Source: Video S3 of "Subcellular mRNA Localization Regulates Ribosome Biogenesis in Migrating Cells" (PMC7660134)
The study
The authors ask how mRNAs that encode ribosomal proteins are distributed inside migrating human cells. Here they use MDA-MB231 breast cancer cells engineered with a live RNA imaging system: a doxycycline-inducible reporter mRNA carrying MS2 repeats, plus the MS2-binding protein MCP fused to GFP. The reporter begins with either a wild-type or a mutant 5′TOP motif, a pyrimidine stretch found at the start of ribosomal protein mRNAs.

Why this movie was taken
It is part of checking the inducible reporter lines. It shows cells of the mutant 5′TOP line with no doxycycline added. The single grey channel is MCP-GFP, which binds the MS2 repeats of the reporter mRNA when that mRNA is present. Spinning disk confocal, 100× magnification, 200 ms frames, stated as 10 s in total; no scale bar or clock is printed. One panel.

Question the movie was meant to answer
How is the MCP-GFP signal distributed in these cells when the reporter has not been induced?

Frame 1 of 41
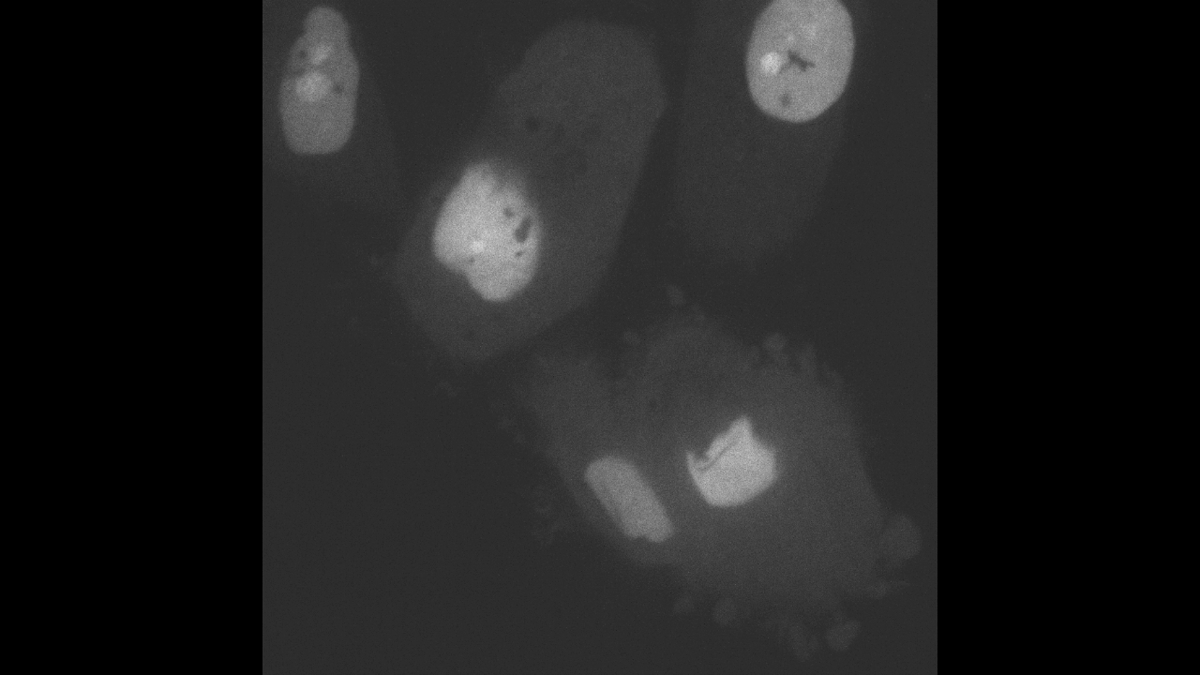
These MDA-MB231 breast cancer cells carry a two-part RNA sensor: a doxycycline-inducible reporter gene whose mRNA contains MS2 hairpins, and the coat protein MCP-GFP, which binds those hairpins. In other MS2 systems, MCP is often given a nuclear localisation signal, so unbound protein is held in the nucleus, while reporter mRNAs carry bound copies into the cytoplasm and appear there as moving spots. The 5′TOP motif, probably mutated here, normally allows cells to tune translation of ribosomal protein mRNAs to growth conditions. Without doxycycline, this movie tests the baseline: where MCP-GFP sits with little or no target RNA, and whether the promoter leaks.

The cells look uninduced. MCP-GFP is concentrated in every nucleus, and the cytoplasm holds only a weak, even haze without distinct mRNA-like spots, consistent with a mostly free, nuclear-retained pool. Within nuclei, some compartments exclude the protein and a few patches concentrate it. The larger patches look too broad for single transcripts and may be nucleolar, but a small bright focus could also be a leaky transcription site. Nuclear brightness differs between cells, probably reflecting expression level or focal depth. The lower cell area, with two nuclei, one deeply folded, may be one binucleate cell or two overlapping cells; rounded protrusions at its margin resemble blebs.

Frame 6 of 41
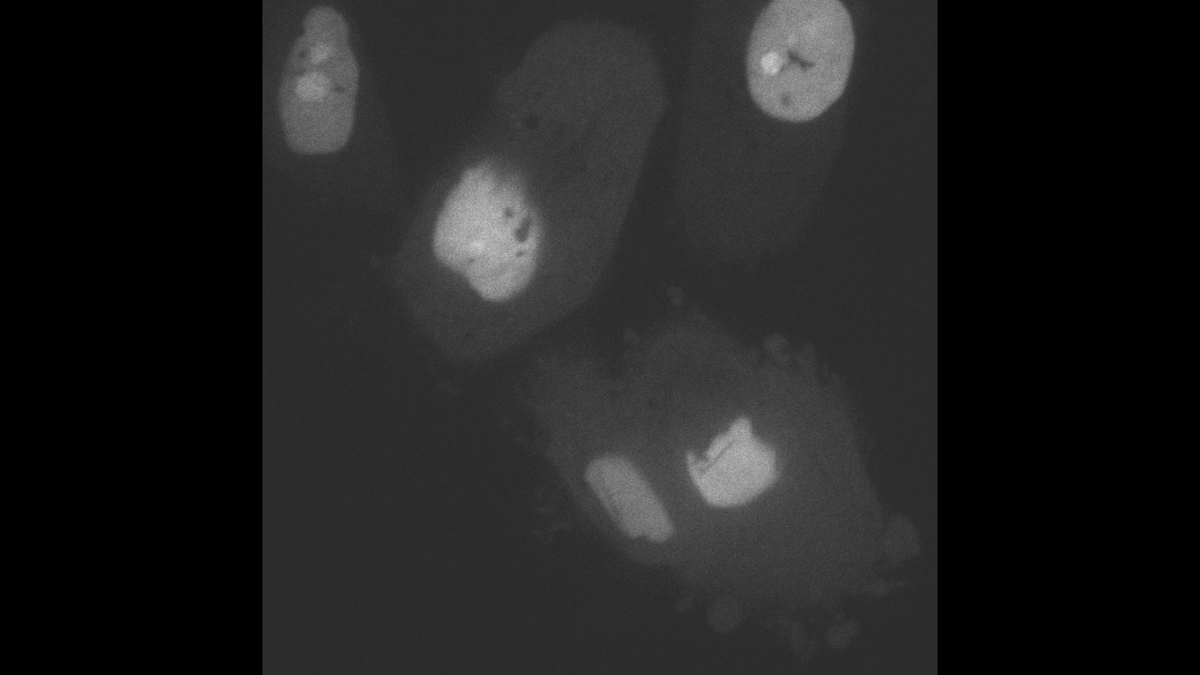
MCP-GFP keeps its uninduced distribution over this interval of roughly one second, with nuclei bright, cytoplasm faint and no net shift between them. No persistent spot appears or travels through the cytoplasm. In other cells, single mRNAs typically move far enough in a second to be seen as jumping spots, whereas unbound MCP-GFP diffuses so fast that it blurs into a haze within one exposure. The even cytoplasmic signal is therefore probably free protein, although very rare, dim or out-of-focus transcripts could be missed. The bright nuclear patches and the MCP-GFP-poor compartments hold their positions, as expected for structures embedded in chromatin or nuclear bodies, though single molecules may still exchange through them.

The lower cell area is blebbing. On its margin facing away from the other cells, one small round bleb swells to about 1.7 times its starting area, while smaller protrusions beside it shrink slightly. In other cells, blebs grow when membrane freed from the actin cortex is pushed out by internal pressure from actomyosin contraction (PMC3989058), which is the probable cause here. MCP-GFP marks the cytoplasm that flows in, but the cortex itself is unlabelled.

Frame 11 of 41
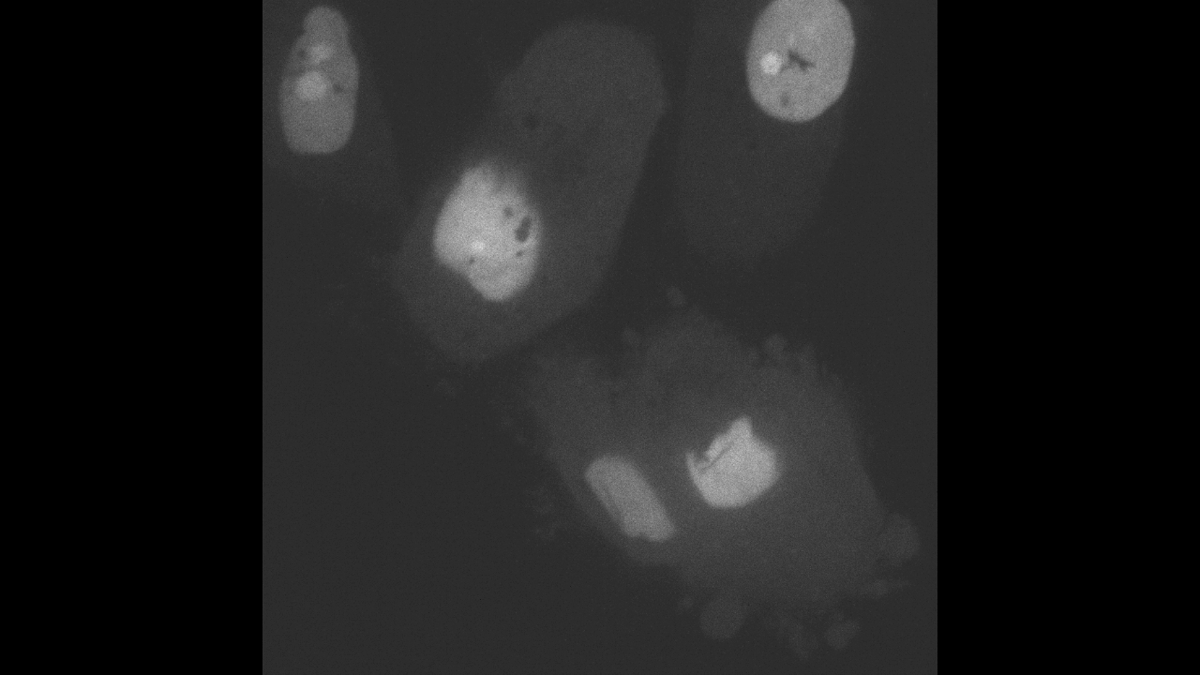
The same bleb keeps expanding on the outer margin of the lower cell area and by now covers about 2.6 times its starting area. Its MCP-GFP signal per unit area hardly changes as it grows, so cytoplasm with freely mobile MCP-GFP is filling it rather than a fixed amount being spread thinner. Growth stays smooth and rounded, as expected for pressure-driven membrane without a rigid cortex, although actin is not imaged. Several smaller protrusions shrink over the same second, and one on the margin facing the other cells begins to fade, so blebs on one cell area are at different stages of their cycle.

MCP-GFP otherwise keeps its uninduced distribution, with bright nuclei, a weak even cytoplasm and no persistent mRNA-like spot. Its nuclear retention, by import or by binding inside the nucleus, balances any loss to the cytoplasm. The small focus in the large indented nucleus stays in place and varies only within frame-to-frame noise, so there is no sign of a transcriptional burst or of mRNA leaving it. Bursts usually last minutes, however, so a leaky site remains possible. A few small MCP-GFP-poor gaps in the cytoplasm are probably vesicles or other organelles that exclude the protein.

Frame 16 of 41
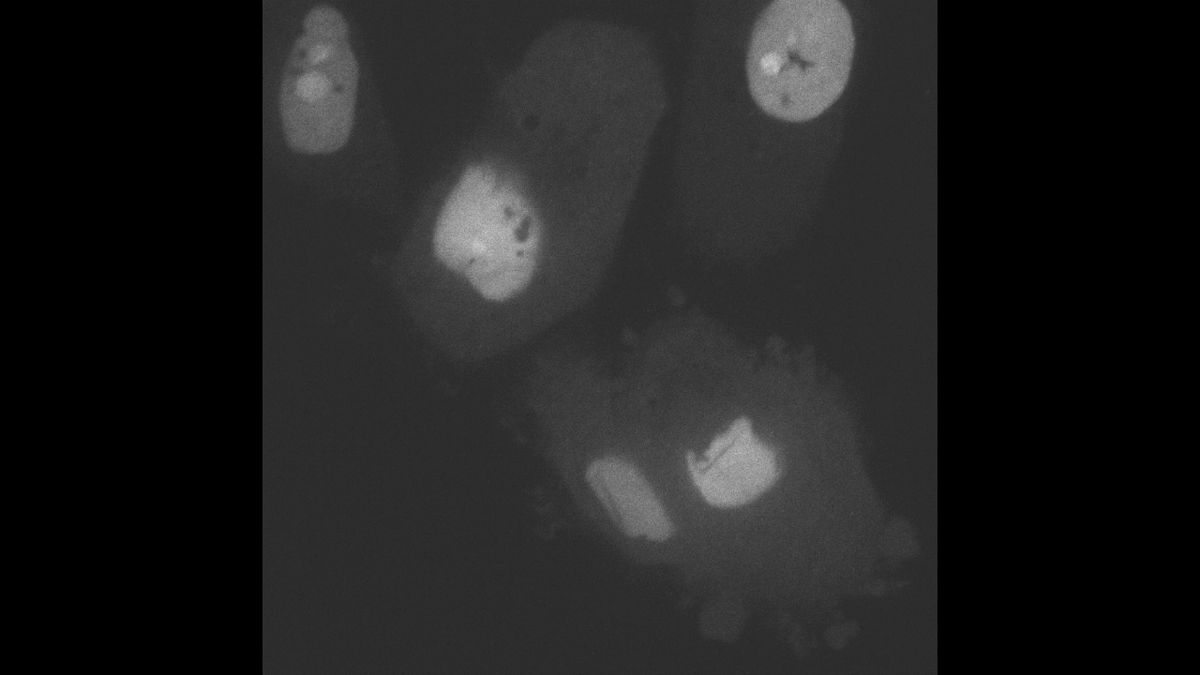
The expanding bleb on the lower cell area slows and stops, reaching about three times its starting area at roughly three seconds. In other cells, expansion ends as a new actin cortex assembles under the bleb membrane, and its contraction later pulls the bleb in (PMC3989058). A new cortex could explain the stop here, but a local balance of pressure and membrane tension would look the same. Meanwhile a rounded bleb on the margin facing the other cells keeps fading, and the large bleb at the outer corner begins to shrink, as retraction would produce.

MCP-GFP does not otherwise redistribute. Nuclei keep their excess, and no mRNA-like spot persists or moves through the cytoplasm, which fits a promoter that is nearly silent without doxycycline, at least in this focal plane.

The cells differ in how much MCP-GFP lies outside the nucleus: the cell with the smooth oval nucleus has about half the cytoplasmic signal of the lower cell area, although its nucleus is intermediate in brightness between the two nuclei there. Reporter mRNA carrying MCP-GFP out could raise cytoplasmic signal, but it should then appear as spots. Differences in cell thickness, focal depth or nuclear import are therefore more likely.

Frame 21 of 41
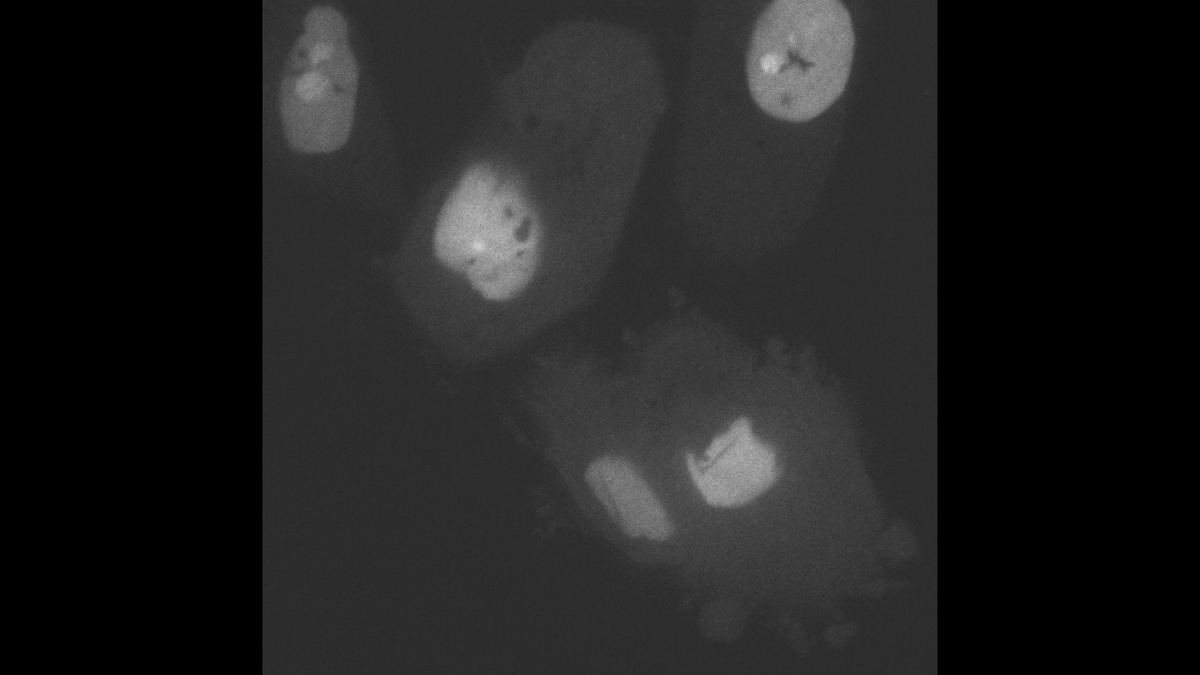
MCP-GFP remains at its uninduced distribution midway through the movie: nuclei keep their excess, and no spot persists or travels through the faint cytoplasm. The lack of detectable mRNA-like particles across about four seconds continues to fit a promoter with little or no leak. The enlarged bleb on the lower cell area now holds a steady size, while the large bleb at the outer corner and the rounded one facing the other cells go on shrinking. Neighbouring blebs that stall and shrink at once point to local control at each bleb, not to a swelling or deflation of the whole cell.

The stable nuclear pattern complicates the earlier suggestion that the broad bright patches are nucleolar. Three nuclei contain both MCP-GFP-rich and MCP-GFP-poor compartments, and if the poor ones are nucleoli, the patches are probably other nuclear bodies or protein accumulations. Without a nucleolar marker, either assignment is a guess. The two nuclei in the lower cell area show no comparable bright patch in this plane, so such accumulation is not needed to hold MCP-GFP in the nucleus. The small focus in the large indented nucleus stays fixed, spans roughly an eighth of the nuclear width and releases no visible particle. It is too broad for a single transcript, leaving a weakly active reporter site possible but unsupported.

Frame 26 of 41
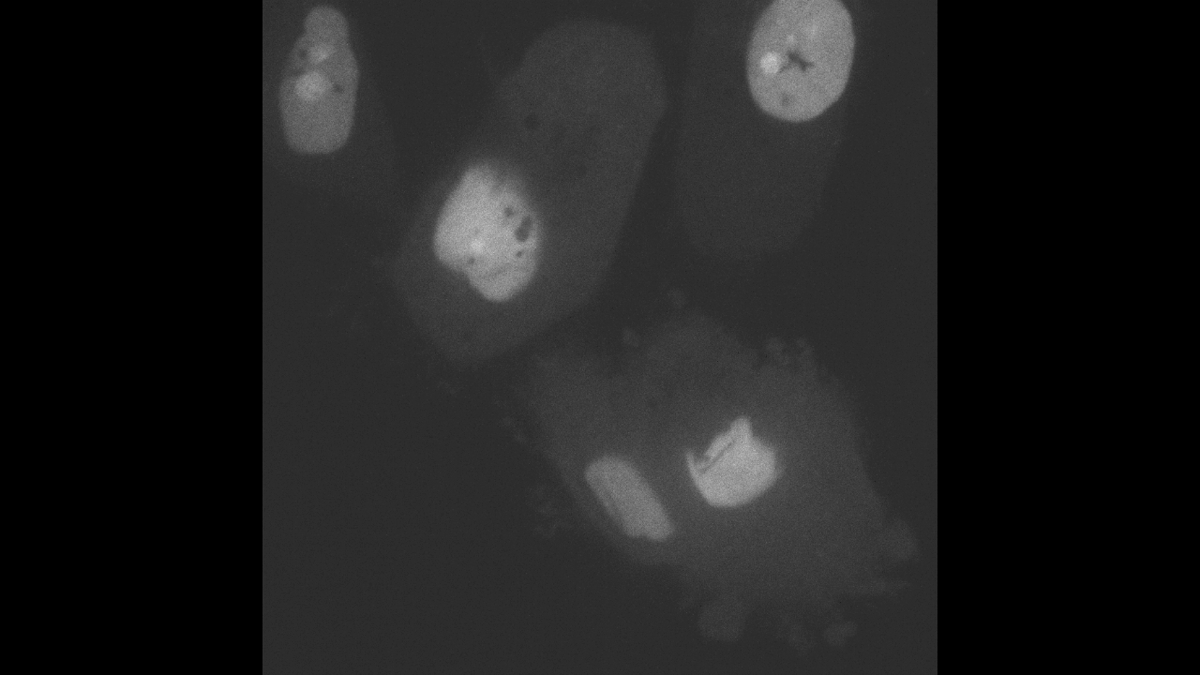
A new bleb begins on the lower cell area during this second. It rises on the margin facing the other cells, directly beside the rounded bleb that has been fading, and a low bump starts to swell near the outer corner. The large bleb formed earlier keeps its size. Pressure released or cortex weakened next to a retracting bleb could favour a new one there, but that link is a guess.

MCP-GFP keeps its uninduced distribution. Nuclei hold their excess, and no mRNA-like spot persists or moves through the cytoplasm, so about five seconds now pass without sign of reporter leak in this plane. The small focus in the large indented nucleus flickers only within noise.

The misshapen nucleus in the lower cell area keeps its narrow MCP-GFP-poor cleft, probably a fold of the nuclear envelope enclosing cytoplasm. It still retains MCP-GFP, with no plume or local rise outside it. In other cells, envelope rupture quickly breaks this separation and lets nuclear contents mix with cytoplasm (PMC13761373), so this envelope is probably intact despite its deformation.

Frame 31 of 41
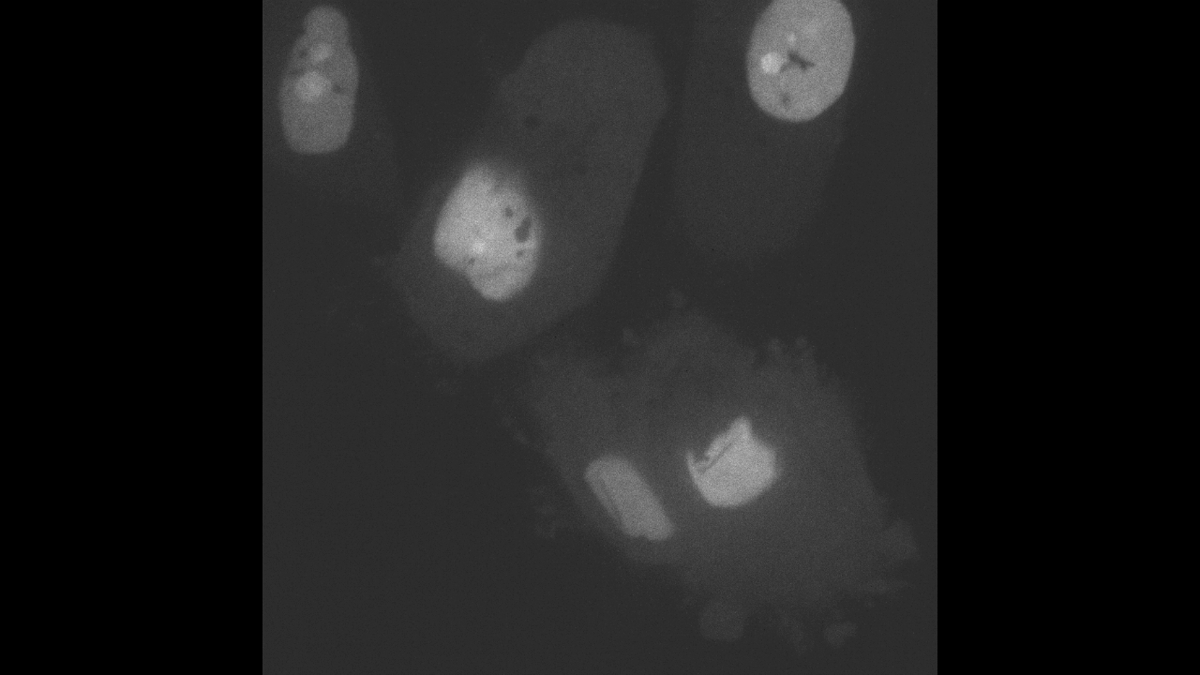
The new bleb on the margin facing the other cells rounds up and brightens as cytoplasm carrying MCP-GFP enters it, and its older neighbour continues to fade. A second small bleb is just becoming visible beside the thin spike at the outer end. The lower cell area is therefore still starting blebs while others shrink, as in an actively blebbing cell, although one optical plane cannot show how each bleb changes in depth.

MCP-GFP keeps its nuclear excess, with no spot persisting or moving through the cytoplasm. About six seconds without a visible mRNA-like particle further supports little or no promoter leak in this plane. The small focus in the large indented nucleus has not moved.

The elongated nucleus in the lower cell area also carries a thin MCP-GFP-poor line along its length, faintly present from the start. This is probably a shallow groove in the nuclear envelope, so both nuclei there may be folded, perhaps by cytoskeletal forces or by crowding if they share one cell. Such forces acted before the movie, because neither fold changes appreciably while blebs come and go.

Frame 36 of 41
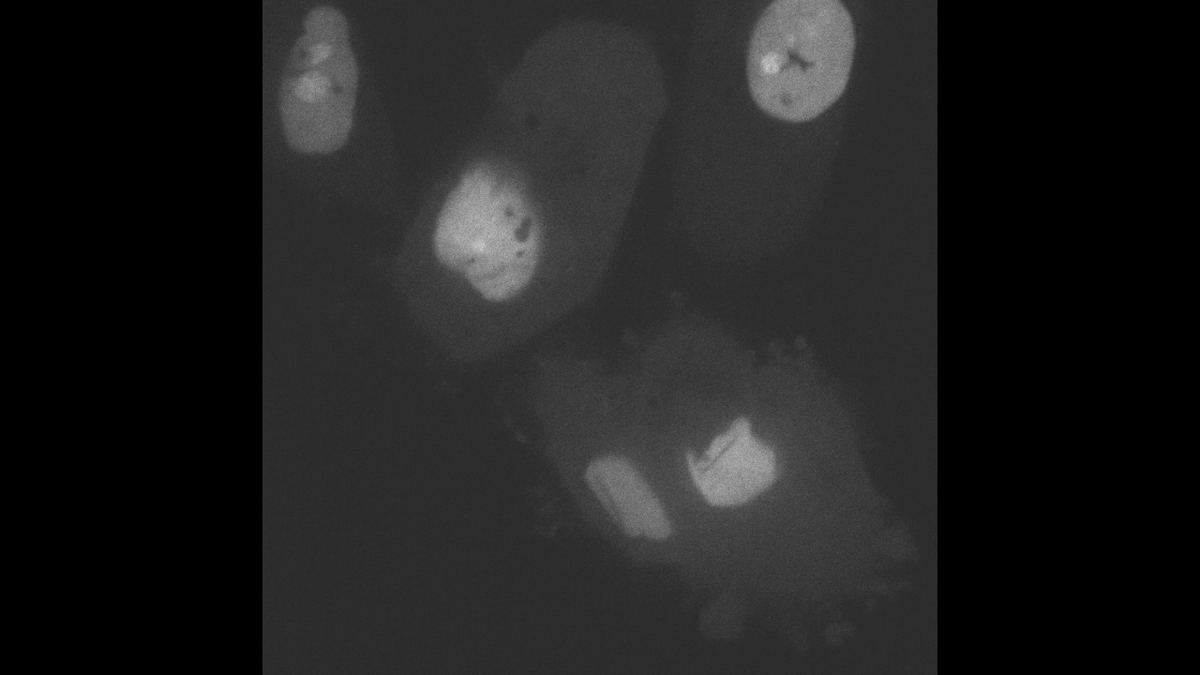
The new bleb facing the other cells reaches full brightness and stops growing, about three seconds after it first rose. Its older neighbour has now lost more than half its signal. The small bleb beside the spike keeps enlarging, while the corner bleb keeps shrinking. In other cells, expansion often takes 10–30 seconds and retraction one to two minutes (PMC4632591), so these small blebs run through the cycle quickly. Shrinkage could be exaggerated if a bleb also tilts out of the optical plane, but a general focus drift is unlikely because neighbours change in opposite directions.

MCP-GFP holds its uninduced distribution through roughly seven seconds, with nuclei keeping their excess and no mRNA-like spot persisting or moving through the cytoplasm. The bright patches and MCP-GFP-poor compartments keep their places and contrast in all three nuclei that have them; the dimming of the small spot in the oval nucleus is no larger than noise. The folds in both lower nuclei persist without local MCP-GFP leakage, consistent with intact envelopes.

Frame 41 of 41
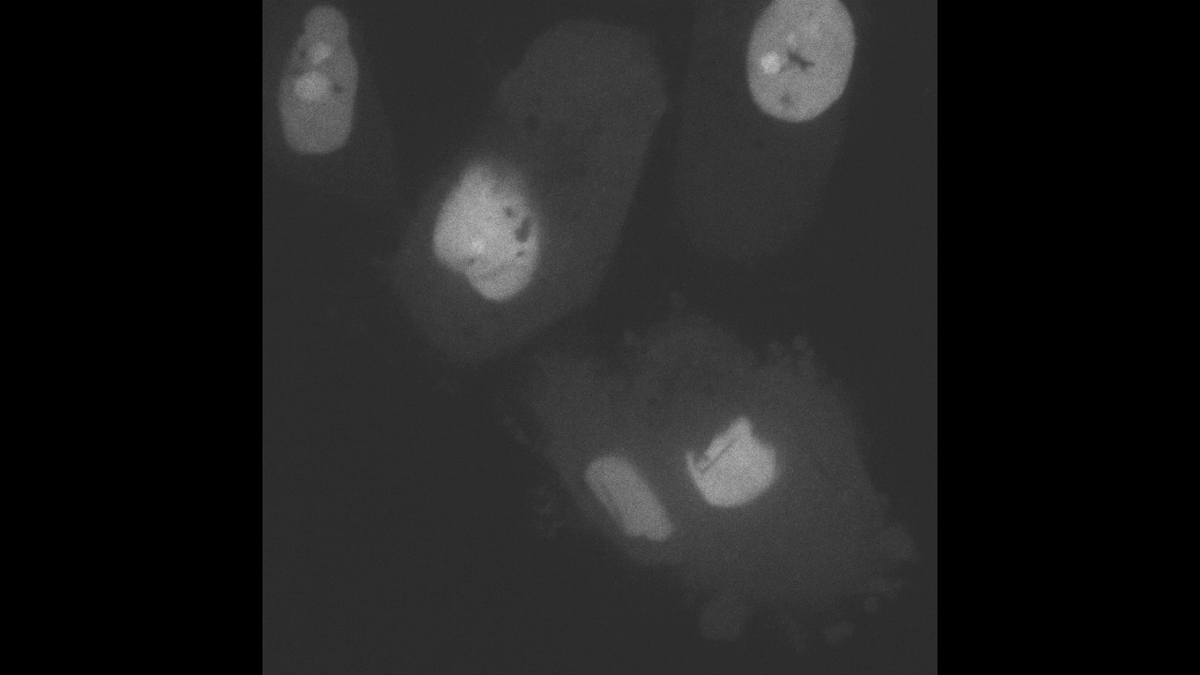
MCP-GFP ends the movie as it began, concentrated in the nuclei with a weak, even cytoplasmic pool and no mRNA-like spot that persists or travels. Nuclei and cytoplasm have both dimmed by roughly a tenth since the start, as expected from bleaching, so the balance between them has not moved. Across about eight seconds, these cells therefore give no visible sign of reporter mRNA carrying the coat protein out, which fits a promoter with little or no leak without doxycycline. In two companion movies of the study, probably the induced ones, the cytoplasm is instead full of distinct specks, so the imaging can show such signal. Dim, rare or out-of-plane transcripts could still be missed.

The lower cell area is still blebbing. The small bleb beside the spike keeps growing, the older bleb facing the other cells is almost gone, and the large bleb that expanded early still holds about three times its starting area. The small focus in the large indented nucleus remains in place, so its identity is unresolved. Both folded nuclei retain MCP-GFP, so blebbing of the cell surface is not accompanied by visible loss of nuclear contents.

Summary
The cells hold most of their MCP-GFP in the nucleus, probably through a nuclear localisation signal. In other MS2 systems, induced reporter mRNA carries bound MCP-GFP into the cytoplasm as mobile spots. Here, from frame 1 (0 s) to frame 41 (about 8 s at 200 ms per frame, 10 s as stated), every nucleus stays bright, the cytoplasm stays faint and even, and no spot persists or travels. Both compartments dim together by roughly a tenth, as in bleaching, so their balance does not move. The cells therefore look uninduced.

Within nuclei, MCP-GFP-rich patches and MCP-GFP-poor compartments keep their positions, and their flicker stays within noise. The folded nuclei show no MCP-GFP leakage.

The main change is blebbing of the lower cell area. One bleb triples in area by about frame 16 (3 s) and then holds its size. Others shrink throughout. A new bleb rises beside a fading one from about frame 22 and is full by about frame 34, and a second small one appears from about frame 30.

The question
Without induction, MCP-GFP is concentrated in the nuclei, with a weak, diffuse cytoplasmic pool and no persistent mRNA-like spots. This holds in every frame, so the movie clearly answers how the signal is distributed in these cells and this plane. Two companion movies, probably the induced ones, show a cytoplasm full of specks, which makes the smooth cytoplasm here meaningful.

It only partly answers whether the promoter is silent. Spots about half as bright as the local cytoplasm should have been seen, but dimmer, very fast, rare or out-of-focus transcripts could be missed. Only a few cells are visible, and the nuclear foci are unidentified. The movie says nothing about how the 5′TOP mutation affects mRNA, and the line and doxycycline status are probable, not certain.

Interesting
1. Three nuclei contain fixed MCP-GFP-rich patches or foci. They could be nuclear bodies, protein accumulations or, for the smallest, a leaky transcription site, although even that focus spans about an eighth of the nuclear width and is too broad for a single transcript. I am confident they exist but not what they are. Nucleolar and speckle markers, MS2 FISH and cells lacking the reporter gene would help decide.

2. The lower cell area blebs actively, with neighbouring blebs growing, stalling and shrinking at the same time. I am confident of this, because nuclei stay in register and opposite changes in neighbours argue against focus drift. Growth of the new bleb takes about three seconds, faster than the 10–30 s described elsewhere (PMC4632591). Cortical contractility, stress from imaging or early death could cause it, and some cells in companion movies also carry bleb-like protrusions, so it need not relate to this reporter. Longer z-stack imaging with membrane, actin and myosin markers, blebbistatin and a viability dye would test this.

3. The two nuclei there are sharply angular or grooved yet retain MCP-GFP, suggesting folded but intact envelopes. I am fairly sure of the deformation, less so of its cause, or whether this is one binucleate cell. Lamin and membrane labelling, with an envelope-rupture reporter, would resolve it.

